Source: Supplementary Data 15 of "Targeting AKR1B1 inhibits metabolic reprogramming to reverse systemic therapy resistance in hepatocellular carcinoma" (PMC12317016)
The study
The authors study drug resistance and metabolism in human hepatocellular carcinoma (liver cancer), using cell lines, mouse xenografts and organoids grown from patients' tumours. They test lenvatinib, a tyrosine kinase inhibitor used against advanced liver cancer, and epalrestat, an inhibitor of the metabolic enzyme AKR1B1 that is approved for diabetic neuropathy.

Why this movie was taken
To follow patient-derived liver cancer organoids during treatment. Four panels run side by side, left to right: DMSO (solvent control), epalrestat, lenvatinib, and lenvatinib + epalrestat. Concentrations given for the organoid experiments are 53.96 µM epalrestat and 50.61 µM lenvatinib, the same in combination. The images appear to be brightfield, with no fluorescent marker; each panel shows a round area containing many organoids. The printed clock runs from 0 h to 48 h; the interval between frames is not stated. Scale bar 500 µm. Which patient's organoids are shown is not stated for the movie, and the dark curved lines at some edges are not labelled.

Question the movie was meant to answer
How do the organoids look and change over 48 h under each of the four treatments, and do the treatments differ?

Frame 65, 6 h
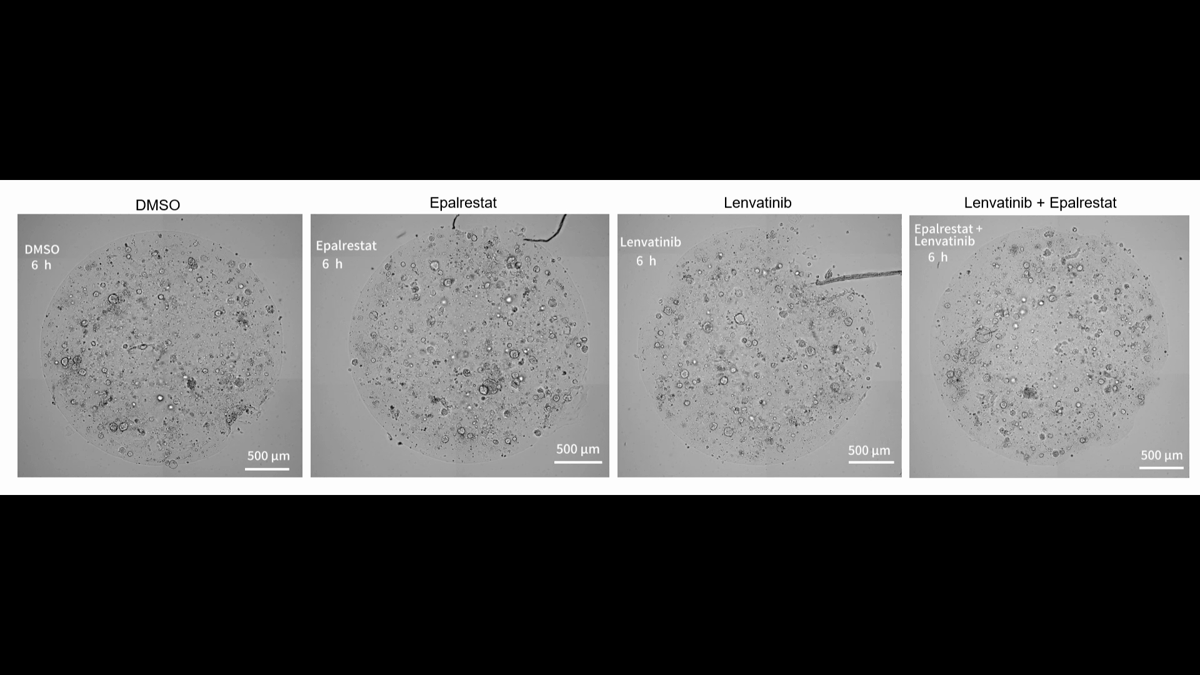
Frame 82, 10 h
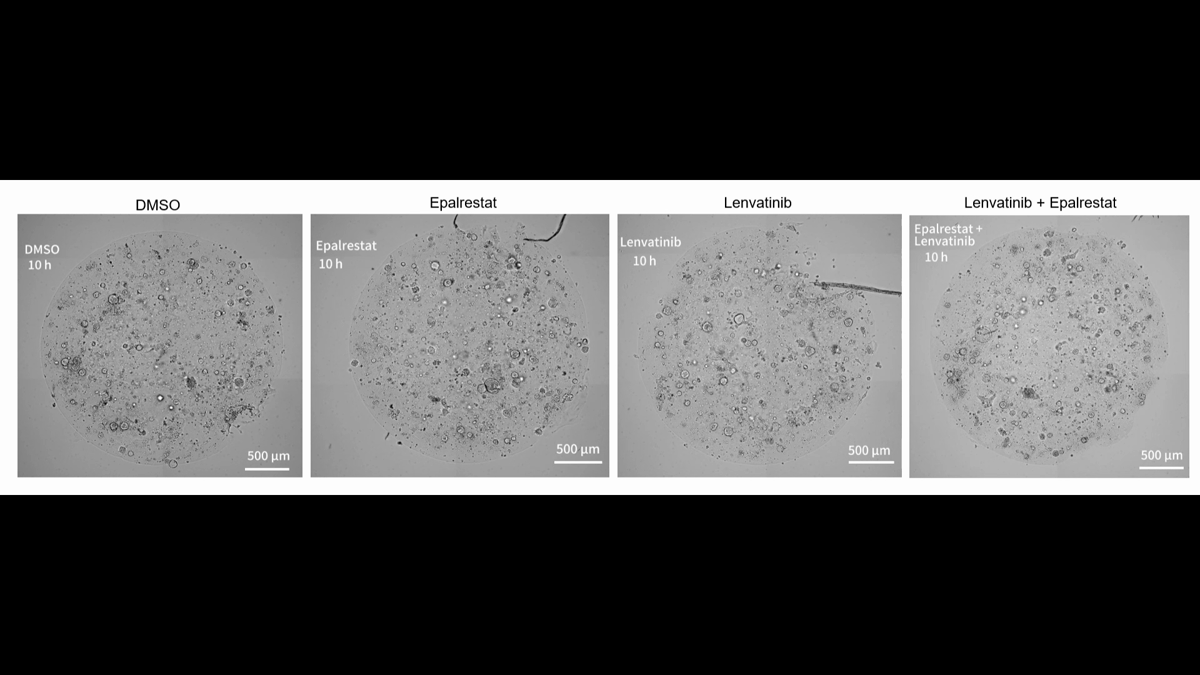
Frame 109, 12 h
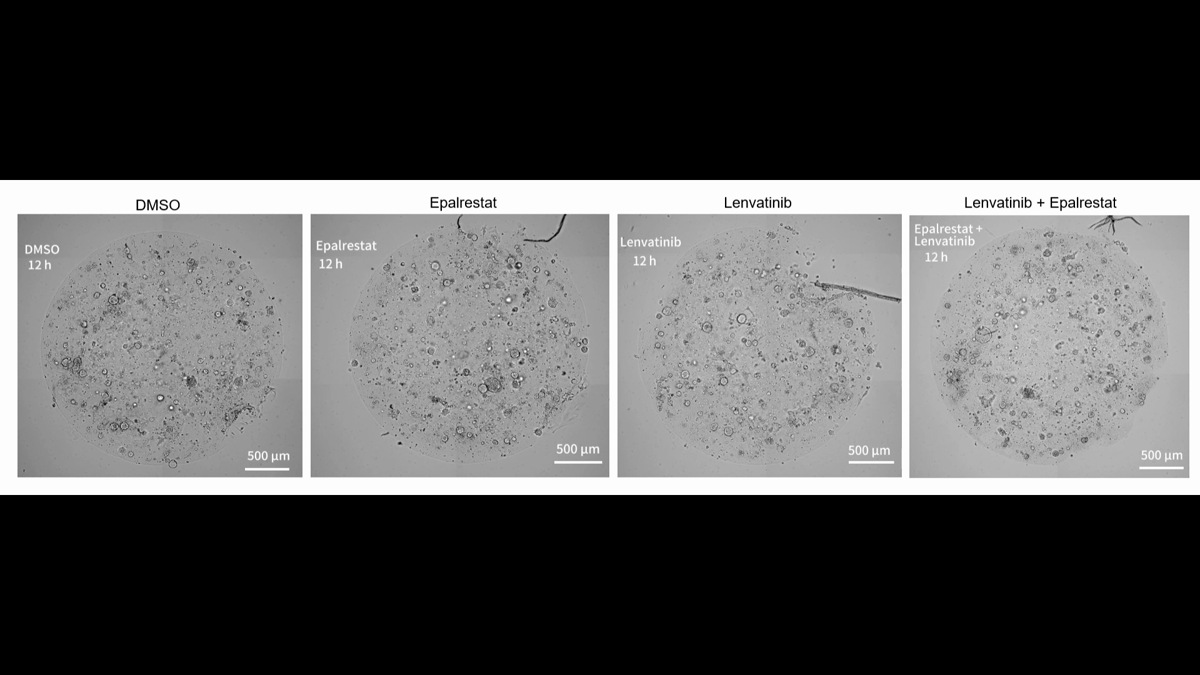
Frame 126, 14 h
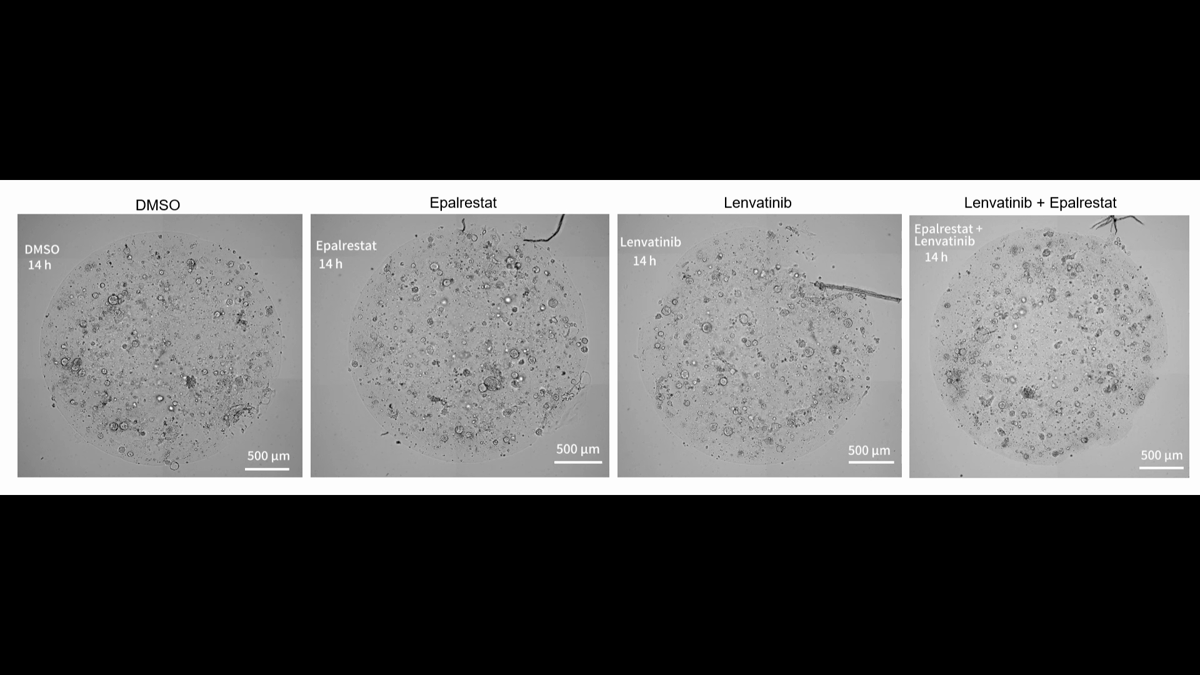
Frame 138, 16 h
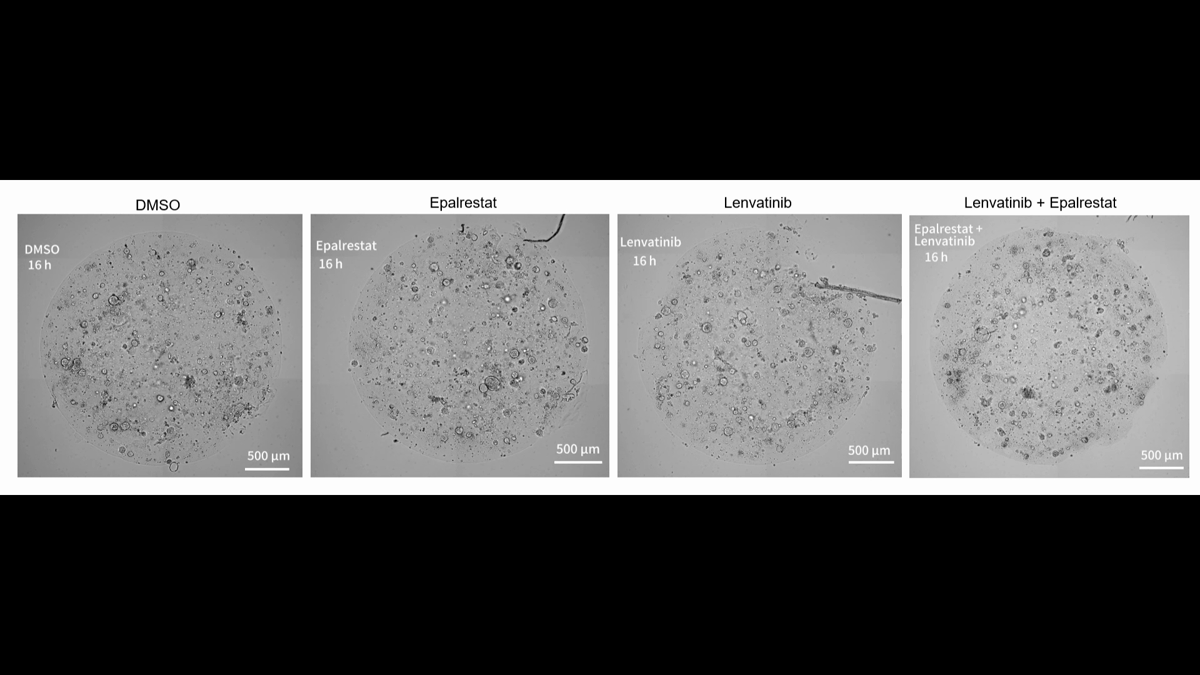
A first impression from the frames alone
Lumen clarity is lost early under both drugs while organoids stay whole; epalrestat alone is nearly silent. Frames: clear-centred rings in the combination fall to about half by 10 h and almost none by 26 h. Lenvatinib alone declines only from about 16 h and keeps about a quarter at 48 h. Epalrestat alone tracks DMSO. Affected organoids darken and condense in place and rarely fragment. Knowledge: lumens depend on ion and water transport and sealed junctions, and AKR1B1 consumes NADPH, makes the osmolyte sorbitol and clears aldehydes. Inference: AKR1B1 may be dispensable at rest but needed to keep the epithelium sealed or pumping once lenvatinib stresses it, so transport or sealing fails before adhesion. Loss of osmolyte control is a less obvious alternative to redox failure. There is one gel per arm.

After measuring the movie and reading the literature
Two drugs dim liver-tumour organoids sooner than one
In one gel per treatment, bright-centred liver cancer organoids dulled about 10 hours sooner with lenvatinib plus epalrestat than with lenvatinib alone, most likely because they were dying faster, which the paper already measured at 48 h; nothing shows that fluid-filled cavities failed first.

What could not be tested comes first. There is one gel per treatment, no death dye during the film, no image stack, and no leak or metabolite measurement in organoids. The cause of what is seen is therefore inferred.

Healthy organoids here look like bright discs or clear rings with a dark rim. The claim is that both drugs together remove the clear centres early, while organoids stay whole and epalrestat alone does almost nothing.

The early dulling is there. The film holds 25 images, 2 h apart. Counts of bright centres under the combination go from 22 at 2 h to 13 at 10 h and 2 at 26 h; lenvatinib holds until about 16 h, then falls. Following individual organoids gives a slower course: 15 of 18 dull under the combination, half by 18 h, against 9 of 14 with lenvatinib, half by 28 h. Dark area nearly doubles in the combination from 2 to 48 h and is flat in DMSO and epalrestat. Blurring a frame at least as much as nearly all later frames blur removes only 2 of 13 bright centres, so focus does not explain it.

Several results weaken it. The difference between the two arms reaches p=0.013 at one threshold, but 0.15-0.17 at two others. DMSO organoids also dull (15 of 28), and lenvatinib never differs from DMSO by tracking. A looser count in the combination rises late instead of falling. Lenvatinib's drop coincides with a small loss of sharpness at 16-18 h. 'Stays whole' is only partly seen: compact clusters condense, one large thin-walled sphere collapses, lenvatinib organoids turn ragged, and a retention test did not discriminate.

The proposed mechanism is not supported. Bright centres are not shown to be cavities; many look like small spheres acting as lenses, and the stained organoid in Fig 6g is largely solid. The paper measured live cells at 48 h: 98% in DMSO, 78% with epalrestat, 51% with lenvatinib, 10% with both. Faster death explains the order of the two lenvatinib arms. It does not explain everything: epalrestat organoids stay clearer than DMSO although more cells are dead, so clarity is a coarse readout. In brain endothelium epalrestat strengthens junctions.

The nearest known result is the source paper itself. What is left as new is a time course it filmed but, as far as I could find, did not plot; the picture of Supplementary Fig 50 could not be opened. A death dye and a leak dye imaged every 2 h in replicate gels would decide the order. I put structure failing before death at 0.05.

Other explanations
1. Failure of sealing or pumping before death because AKR1B1 is blocked (about 6%). For: one thin-walled sphere collapses at 16-36 h; dulling begins by 8-12 h. Against: lumens unproven; no leak, swelling or death timing; epalrestat strengthens tight junctions in stressed brain endothelium (PMC10224835), though another cell type.
2. Osmolyte (sorbitol) failure (about 2%). For: AKR1B1 makes sorbitol (established). Against: epalrestat alone causes no dulling; nothing was measured.
3. Focus or gel settling as main cause (about 7%). For: DMSO rings also dull; lenvatinib sharpness steps down at 16-18 h. Against: matched blur removes only 2-3 of 13-16 bright spots, and darkening is specific to the lenvatinib-containing arms.
4. Display or exposure drift (about 3%). For: combination background rises about 22%. Against: the change survives local normalisation.
5. Unequal starting gels (about 2% as main cause): fewer bright rings at 0 h in lenvatinib (15) and combination (18) than DMSO (39) and epalrestat (56). Weakens comparisons with DMSO and epalrestat more than lenvatinib vs combination.

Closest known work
Nearest: PMC12317016, the source (opened). Same gels and drugs; reports greater death under the combination at 48 h. Left as new: only the timing of dulling and darkening, from one gel per arm.
PMC8724556 (opened, passages): live/dead status of colon cancer organoids followed in brightfield; same readout idea, different tumour and drugs.
PMC10060271 OrBITS (opened, passages): brightfield kinetics plus a death dye.
PMC9688926 (opened, passages): 48 h label-free imaging of cholangiocarcinoma organoids under sorafenib; growth inhibition, occasional caspase-positive cells in lumens.
PMC10216787 (opened, passages): viability and death markers in prostate organoids.
PMC10224835 (opened, passages): epalrestat raises tight junction proteins in brain endothelium, opposite in direction to the proposed failure.
PMC11269295, PMC10937908 (search openings only): lumen fluid in organoids.

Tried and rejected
A check gave no output; rerun with a faster background filter. The first tracker jumped to the brightest nearby pixel: random gel positions passed as 'clear' in 4-18% of cases and two of 12 lenvatinib seeds were debris; replaced in a check. The object-retention test did not separate arms and was weak in DMSO (10 of 20), so it is not used as evidence for 'stays whole'. An earlier draft of this report said that 'almost none by 26 h' held only for the brightest cut; the counts show it holds for both the 1.08 and 1.12 cuts, and this is corrected. Searches for early lumen or transparency loss under kinase inhibitors found no match, which does not prove absence.

